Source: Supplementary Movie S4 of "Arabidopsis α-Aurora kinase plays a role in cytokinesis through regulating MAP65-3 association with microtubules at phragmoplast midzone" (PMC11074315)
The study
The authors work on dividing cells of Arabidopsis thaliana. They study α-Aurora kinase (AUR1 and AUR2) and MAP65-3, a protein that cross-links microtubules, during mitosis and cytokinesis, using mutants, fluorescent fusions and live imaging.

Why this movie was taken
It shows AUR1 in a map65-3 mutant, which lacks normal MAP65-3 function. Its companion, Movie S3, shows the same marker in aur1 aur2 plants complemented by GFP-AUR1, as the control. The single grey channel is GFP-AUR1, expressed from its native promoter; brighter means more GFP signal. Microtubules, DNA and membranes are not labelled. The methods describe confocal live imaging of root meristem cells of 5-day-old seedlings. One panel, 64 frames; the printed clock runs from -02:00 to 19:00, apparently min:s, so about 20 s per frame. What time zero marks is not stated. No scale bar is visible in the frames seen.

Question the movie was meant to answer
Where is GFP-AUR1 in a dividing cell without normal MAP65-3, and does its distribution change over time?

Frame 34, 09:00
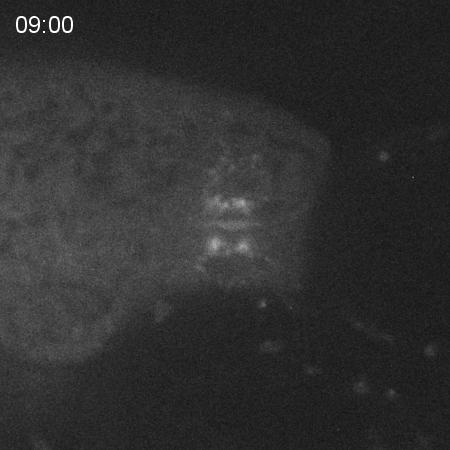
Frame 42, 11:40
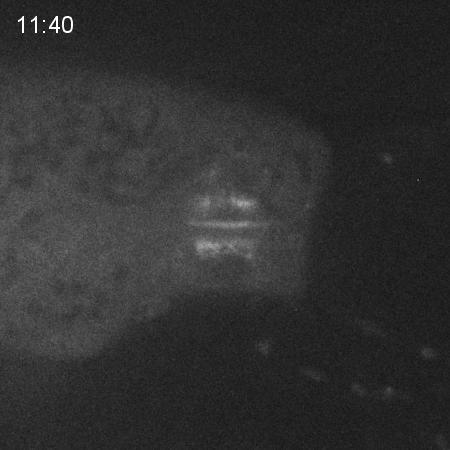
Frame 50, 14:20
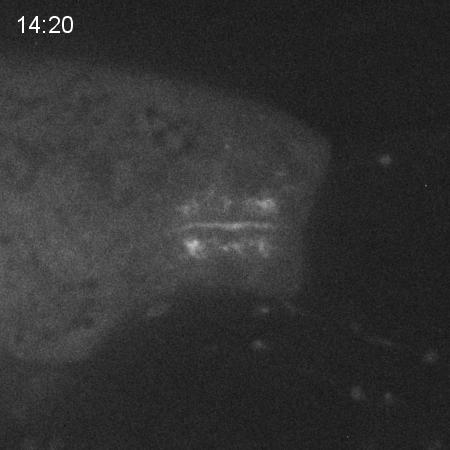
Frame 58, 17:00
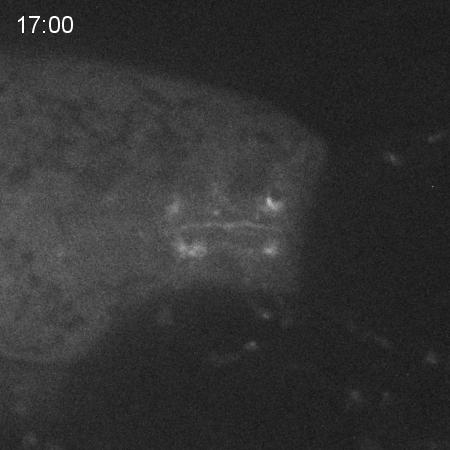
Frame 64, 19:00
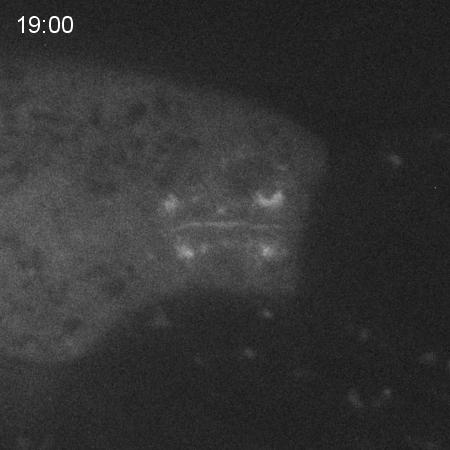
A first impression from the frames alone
Two separate AUR1 sites hold a nearly fixed spacing while the whole apparatus widens. Seen: from 09:00 to about 14:20 the nuclear-side pools roughly double in width, yet their distance from the midline barely changes. The zones between stay dim, so AUR1 does not coat the presumed microtubules along their length. Later the foci draw slightly away from the line. Known: phragmoplast microtubules have plus ends toward the midzone and minus ends toward the nuclei, and MAP65-3 normally cross-links the antiparallel plus ends. Inference: newly added rim microtubules are probably built to the same length as older ones, with AUR1 at or beyond their minus ends, so this length may not depend on MAP65-3. The late increase may be a shift of kinase toward the nuclear surface. The background does not predict a two-site pattern with a fixed gap.

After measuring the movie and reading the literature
Aurora kinase marks keep spacing as phragmoplast widens
In the one filmed plant cell lacking the microtubule cross-linker MAP65-3, Aurora kinase sits on the midline and in two outer bands about 2.4 µm from it while the division apparatus nearly doubles in width; the same layout is seen in the control and printed by the authors, and what sets the spacing was not tested.

A plant cell divides by building a phragmoplast: two facing sets of microtubules whose plus ends meet at the midline and whose minus ends face the daughter nuclei. This movie follows one map65-3 cell expressing GFP-AUR1. Microtubules are not labelled, and no movie of the paper shows them in cells lacking MAP65-3, so the test that the interpretation needs could not be run.

The observation holds in that one cell. From frame 34 to 50 each outer AUR1 pool stays 20 px (about 2.4 µm) from the midline, with a spread under 1 px, while the lower pool widens from 42 to 77 px. Later three of four rim foci move out by about 4-7 px; the fourth first moves in by about 4 px. The zones between are troughs, but brighter than the cytoplasm at the sides, so weak coating or haze is not excluded.

The layout does not need the mutation: the control S3 has the same midline and outer pools. Its spacing is not fixed; the central distance falls from about 25 to 17-21 px, with a stage shift midway. With one cell each, neither behaviour can be assigned to genotype.

The best reading is that the outer pools mark the minus-end side of phragmoplast microtubules. The source paper reports AUR1 at distal ends of emerging phragmoplast microtubules and shows it with tubulin. Wild-type microtubules span about 4.6-4.9 µm by eye, near the 4.9 µm pool spacing, and wild-type length is plotted as unchanged in 12 cells. Tubulin is mixed: S1 holds steady, S9 thins overall with noisy, trendless rims. Nuclear attachment is only partly excluded: the upper-left focus moves from 41 to 71 px away from the upper nucleus, but the upper-right stays 19-25 px from it.

Independence of length from MAP65-3 is not supported. Published map65-3 cells have wider gaps and radiating microtubules, and AUR1 spacing cannot separate microtubule length from gap width.

The nearest paper puts AUR1's partner TPXL3 at the distal ends, just beyond gamma-tubulin, with AUR1 near the nuclear surface. What remains new is a spacing over time in one cell, already visible but unmeasured in Supplementary Fig. 3. That figure also shows outer pools lasting through expansion, a detail the text underplays when it stresses the midzone. Tubulin and gamma-tubulin imaged with GFP-AUR1 in several mutant and control cells would decide.

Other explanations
1. Pools sit on or near reforming nuclear envelopes. About 20% as the main cause. For: early AUR1 rings the nuclei and inner pools abut them; AUR1 and TPXL3 lie near the nuclear surface facing the sister nucleus in fixed cells; the upper-right focus keeps 19-25 px from the upper nucleus. Against: the upper-left focus moves from 41 to 71 px away from that nucleus, so it is not on it. Nuclear segmentation merges with cell edge in two of five windows, and the lower nucleus was not measured. A late shift towards the nucleus stays open.
2. Foci on membranes or cytoplasm beside the plate, spacing set by geometry. About 10%. For: no marker. Against: foci follow the expanding edge and fade inside, as microtubules do.
3. Artefact (drift, focus, display). Under 3% for the main spacing; a tilt or focus change is possible for the uneven late shift.
4. Fixed spacing is specific to the mutant. About 10%. For: the S3 cell narrows (pool to pool about 50 to 35-39 px, frames 84 to 128-131). Against: one cell each, a stage shift near frames 103-106 of S3, and fading central pools.

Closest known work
Nearest: PMC12012799 (opened at passages), Plant Cell 2025: TPXL3, AUR1's partner, is enriched at or near distal phragmoplast ends, beyond gamma-tubulin signal; AUR1 and TPXL3 both lie between daughter nuclei near the nuclear surface. Same: the outer site. Left as new: only a spacing measured over time, in one map65-3 cell.
PMC11074315 (source, opened at passages): outer AUR1 site and constant wild-type phragmoplast length, but no AUR1 spacing.
PMC13606213 (opened at passages): TPXL2 and TPXL3 at or near distal ends with a tubulin marker, tobacco leaf cells.
PMC9643714 (opened at passages): atmap65-3 has a wider midzone gap and microtubules radiating from nuclei; fixed cells, no Aurora.
PMC7139753 (opened at passages): alpha-Auroras on spindle and division plate; passages read do not cover outer pools.

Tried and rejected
First fit used wrong start rows and was discarded; a check replaces it. Automatic width of the upper pool and midline was unstable, so the lower-pool width is quoted. The S3 neighbouring cell could not be measured: three-peak fits failed and peak windows hit their borders, so it counts by eye only. Nuclear segmentation is rough. Rejected: whole-cell drift; all foci on the nuclear envelope; empty gaps. Withdrawn from the first draft: that all rim foci lie well outside the nucleus (measured for one of two upper foci only). Searches on phragmoplast length control and minus ends gave nothing closer.

